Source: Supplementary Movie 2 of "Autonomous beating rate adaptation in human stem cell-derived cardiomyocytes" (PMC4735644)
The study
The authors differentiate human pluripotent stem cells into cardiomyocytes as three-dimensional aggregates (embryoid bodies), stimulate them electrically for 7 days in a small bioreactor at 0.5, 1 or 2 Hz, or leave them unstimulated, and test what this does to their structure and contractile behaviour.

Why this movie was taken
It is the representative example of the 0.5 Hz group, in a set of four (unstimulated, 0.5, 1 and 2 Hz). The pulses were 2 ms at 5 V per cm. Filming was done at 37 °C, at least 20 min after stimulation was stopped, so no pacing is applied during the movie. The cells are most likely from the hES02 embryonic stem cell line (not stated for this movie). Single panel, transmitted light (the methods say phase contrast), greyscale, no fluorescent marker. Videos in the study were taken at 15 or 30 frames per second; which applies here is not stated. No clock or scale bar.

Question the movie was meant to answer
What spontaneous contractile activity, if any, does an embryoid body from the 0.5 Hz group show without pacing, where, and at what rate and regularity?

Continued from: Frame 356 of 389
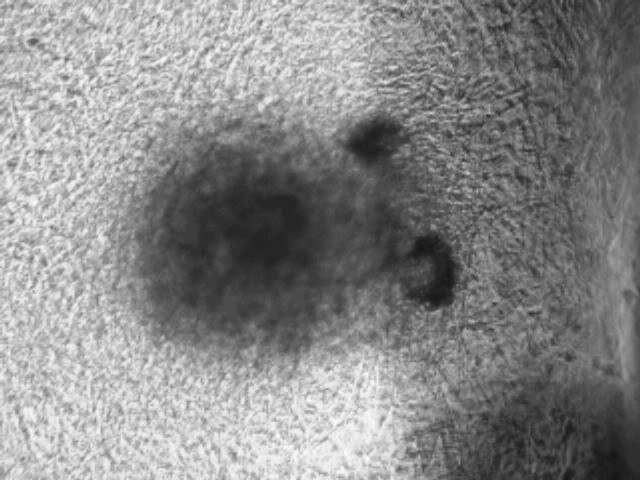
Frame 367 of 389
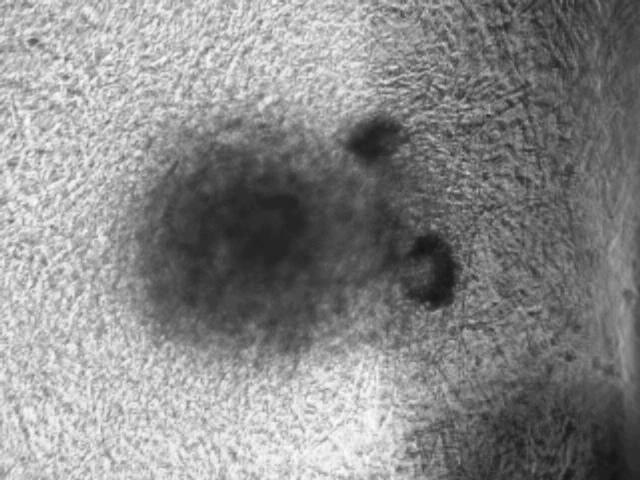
The embryoid body stays in diastole after its eleventh beat, with no new shortening visible by frame 367. The core keeps its resting mottling and the rim streak holds its place, with only flicker-level changes around the knobs. The muscle has been largely relaxed for about 18 frames since 349 (0.6 s at 30 frames per second, or 1.2 s at 15), as in earlier pauses. With a cycle of about 31 frames, the next onset is due at about frames 367 to 370, so no beat is overdue and the rate estimate stands.

The textured surroundings beside the knobs also stay still, giving no sign of a second group of muscle beating out of step. They have moved only when the main mass pulls them, and return with it, as an attached elastic layer would. They may be non-muscle cells or supporting material, although this view cannot identify them. The pacemaker cells within the body are probably near threshold, a change in voltage that would produce no movement yet.

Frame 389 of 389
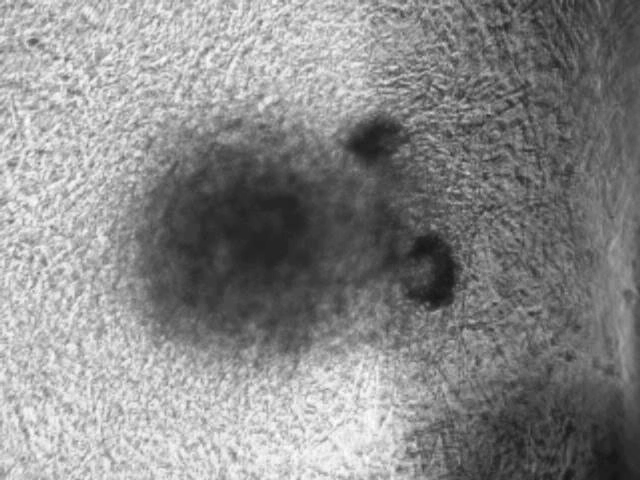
The embryoid body fires a twelfth full unpaced beat and ends the movie in diastole. The muscle begins to shorten between frames 367 and 371. By 374 the core is at its densest, with its mottling merged and the rim streak faint. Relaxation is well under way at 378, and the resting pattern is nearly back by 382 and holds through 389.

Twelve onsets fit a cycle of about 31 frames (about 0.96 Hz at 30 frames per second, or 0.48 Hz at 15), with no missed or extra beat. The main mass therefore contracts spontaneously and regularly and carries the knobs and the surrounding layer with it, most simply because one dominant pacemaker drives coupled muscle.

If the slower rate is right, the intrinsic rhythm lies close to the former 0.5 Hz pacing, perhaps because a week of stimulation altered ion channels or calcium handling. One body of unknown frame rate cannot show that; the unstimulated, 1 Hz and 2 Hz groups are needed.

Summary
The embryoid body behaves as a spontaneously beating cluster. Its main mass contracts and recoils as a unit and carries the two knobs and the surrounding layer with it. The movie opens in the last part of one relaxation, then shows twelve complete beats, starting near frames 25, 57, 87, 117, 149, 180, 212, 243, 274, 306, 337 and 369. In each, the rim is drawn inward by about 3% of the body's width and the tissue becomes denser. Shortening takes about 3 frames, a short plateau about 4, and most of the recoil about 5. The whole excursion lasts about 12 frames (0.4 s at 30 frames per second, 0.8 s at 15), or about 7 at half height. The tissue then rests for about 19 frames.

In cardiomyocytes generally, pacemaker depolarisation triggers calcium release and shortening, and calcium removal allows recoil. Here one dominant pacemaker probably drives coupled muscle, although neither voltage nor calcium is visible.

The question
The movie answers this partly. It clearly shows spontaneous contraction without pacing, located in the main mass, in all twelve beats (for example, rest at frame 117, contraction at 121 and 124, recovery by 131). The rhythm is regular: intervals average 31.2 frames with a standard deviation of 0.4, and beat size varies by only about 2%, with no missed, extra or alternating beats. The absolute rate is unresolved, at about 0.96 Hz for 30 frames per second or 0.48 Hz for 15. Only the slower value lies near the former 0.5 Hz stimulation. The companion examples beat about every 13 frames (unstimulated), 59 frames and unevenly (1 Hz), and 27 frames (2 Hz). At either frame rate the 1 Hz and 2 Hz examples beat more slowly than they had been paced, so these single bodies do not show a simple match. Whether stimulation set the rhythm needs several bodies per group and known frame rates.

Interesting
1. The knobs move with every beat, by a fifth to a quarter of the rim's excursion, and the layer beside them moves about as far. They are probably pulled rather than beating, because they lack muscle, are electrically uncoupled or are too stiff. I am confident of the movement, not its cause. Calcium imaging, then troponin and connexin-43 staining, would separate these.

2. Shortening is uneven. It is strongest along the upper rim and the flank away from the knobs, and weak in the dark core, while the layer outside that flank is stretched. Movement converges on a nearly still point between the core and the lower knob, not on the core. Muscle may be concentrated in that flank, or the knob side may be more firmly anchored; low contrast could also hide motion in the core. My confidence is moderate. Light-sheet calcium and motion imaging, with staining of sections for muscle and hypoxia, would test this.

3. The knob side and upper rim start moving up to about one frame before the opposite and lower parts, consistently from beat to beat. This could be conduction from a pacemaker on that side or slow transmission of tension. I am confident of the order, not its cause. Fast voltage imaging, with contraction blocked, would decide.

4. Shortening is about twice as fast as recoil. Calcium removal, crossbridge detachment or passive tissue mechanics could limit relaxation. I am fairly sure of the asymmetry. High-speed filming with simultaneous calcium and force measurement, before and after partial SERCA inhibition, would show which step sets the pace.

